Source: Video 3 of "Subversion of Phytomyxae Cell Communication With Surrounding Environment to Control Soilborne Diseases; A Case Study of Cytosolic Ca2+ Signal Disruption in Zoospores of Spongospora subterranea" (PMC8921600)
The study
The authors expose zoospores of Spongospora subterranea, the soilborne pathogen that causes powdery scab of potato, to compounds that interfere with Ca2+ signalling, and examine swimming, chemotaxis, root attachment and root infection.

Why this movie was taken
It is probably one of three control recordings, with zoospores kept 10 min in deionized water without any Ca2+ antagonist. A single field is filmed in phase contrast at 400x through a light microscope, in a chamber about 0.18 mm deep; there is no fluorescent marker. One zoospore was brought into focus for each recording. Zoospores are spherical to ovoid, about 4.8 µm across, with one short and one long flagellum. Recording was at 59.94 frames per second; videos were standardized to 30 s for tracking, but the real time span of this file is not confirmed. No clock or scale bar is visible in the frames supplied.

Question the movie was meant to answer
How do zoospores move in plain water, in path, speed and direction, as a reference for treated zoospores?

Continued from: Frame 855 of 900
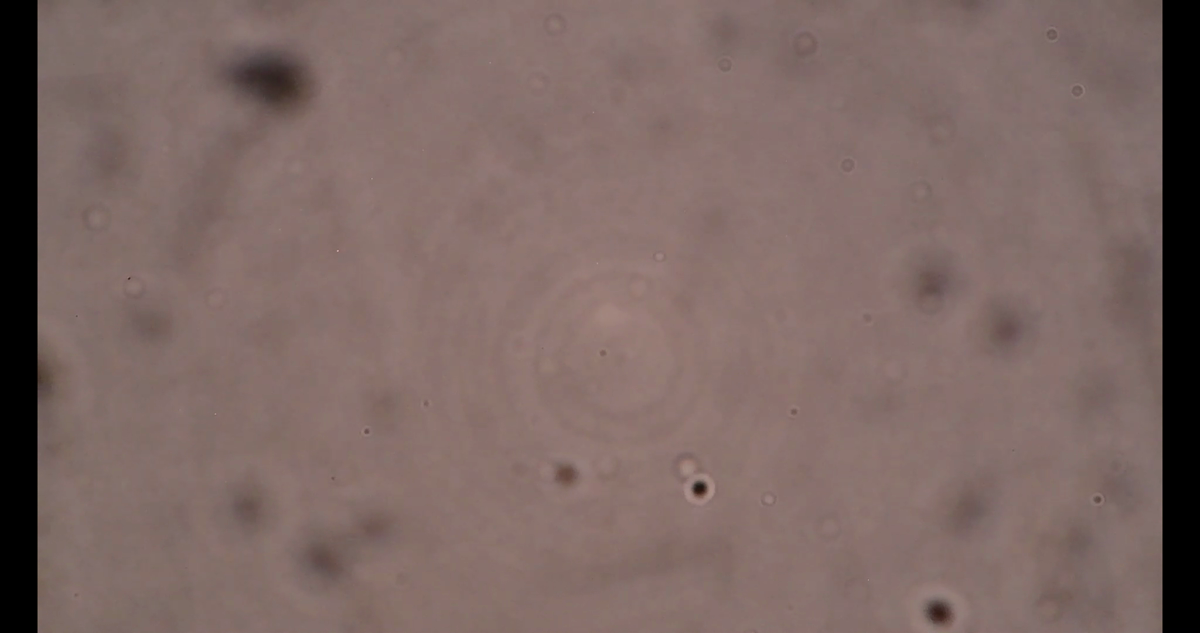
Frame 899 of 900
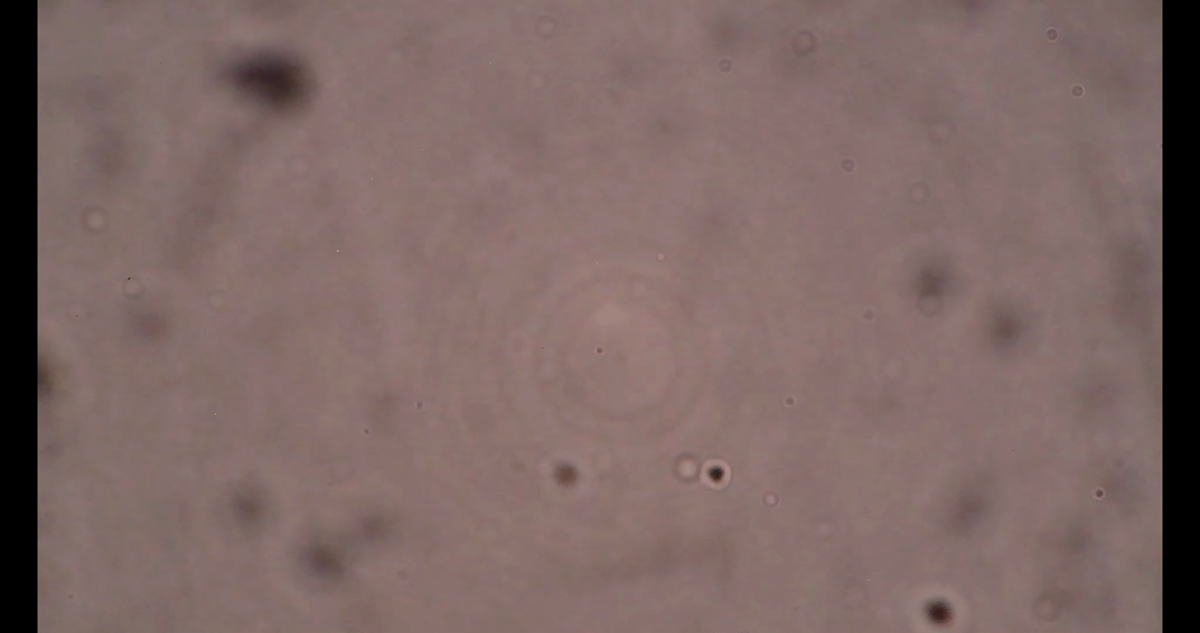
The zoospore ends the recording still motile, making slightly more than one further counterclockwise turn in 44 video frames, so its flagella keep their power and turning bias to the last. It climbs past the pale body, descends on the left, crosses below and returns to the right, ending about one body width beyond its starting side.

Its climb and crossing at the top are still drawn in, and it covers only about half the usual distance there before speeding up on the left. Motion partly along the line of sight would shorten the path in this way, and a brief beat fluctuation could add to it. On the last sweep to the right the loop widens again to about two and a half body widths, so the tilt is probably easing and sustained weakening of thrust is unlikely.

Its centre is light from the top down the left side, then dark along the bottom and on the right, so a tilted orbit or changing body aspect remains plausible. The changing tilt and slight shift of the orbit argue against a rigid, fixed tether. No encystment or directed run is seen.

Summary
Zoospores of *S. subterranea* carry the pathogen through water to potato roots. Each swims with two unequal flagella powered by ATP, with Ca2+ a suspected but here untested control of the beat. One zoospore stays motile throughout frames 1–900 (about 30 s if the file plays at 30 frames/s, which would match the paper's 30 s standard; 15 s at the recorded rate). It swims counterclockwise as viewed and completes about 21 turns, in a loop about three body widths (15 µm) across. Turns take about 44–48 frames until frame 184 and mostly 39–45 afterwards. Brief slowings occur near frames 79, 190, 439, 480, 540 and 622, each with quick recovery. The loop's centre wanders by up to about one body width. Between about 800 and 885 the loop narrows to half its width from side to side but keeps its height, so it probably tilts; it widens again by 899. Larger neighbours hold their places, so bulk flow does not carry the cell around. The steady curve probably comes from asymmetric flagellar thrust, drag near a surface, or both. No frame shows encystment, reversal or a straight run.

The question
The movie answers partly. If this is the water control, this zoospore swims a persistent, nearly circular path and goes almost nowhere: frames 1 and 899 place it on different sides of nearly the same orbit, about 15 µm apart. Frames 457–513 show direction and turning rate best; 627 and 741 show persistence. Speed is roughly 35 µm/s at 30 frames/s or 70 µm/s at 59.94, scaled from a body of 4.8 µm. The paper's caption calls the control path helical; a circle that hardly advances would be a helix of almost no pitch. Another file, Video 1, inferred from file order to be a control, shows similar fast looping at about 43 frames per turn, but clockwise, wider and drifting, so neither sense nor loop size is fixed. Cells followed in Videos 4 and 6 make far smaller, slower loops; their treatments are not labelled. Frame rate, treatment identity and depth motion are unconfirmed. One selected cell cannot define normal behaviour, so this movie alone says nothing about Ca2+ dependence.

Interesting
First, the turn keeps one sense here, while the Video 1 cell turns the other way. In mouse sperm that do not roll, an asymmetric beat makes circles whose sense depends on which face is up (PMC4354980). A similar effect, or opposite chamber walls, could apply; a loose attachment is not excluded. The circling is certain, its cause is not. Filming cells at measured heights from both walls, with high-speed imaging of the flagella, would separate these.

Second, the cell is light-centred over the top and left (frames 745, 796, 873) but dark at the right (477, 899). This is clear in about frames 115–265 and again from about 590, and strongest when the loop is narrowest, so a changing orbital tilt is the likeliest reading. The ovoid body presenting different faces could add to it. I am sure of the pattern, moderately sure of the tilt. Holographic or multi-plane tracking would test it.

Third, the slowings near 190, 480 and 622 last only a few frames and leave the turn unchanged. The file repeats about every fifth frame, but the picture keeps refreshing during these events, so brief beat fluctuations are likely; any link to Ca2+ is a guess. In Phytophthora zoospores, drops in speed come with a new direction (PMC9068220), which is not seen here. The slow advance near 865 may be foreshortening instead. Timestamped high-speed recording, then Ca2+ imaging if a usable indicator can be loaded, would test this.

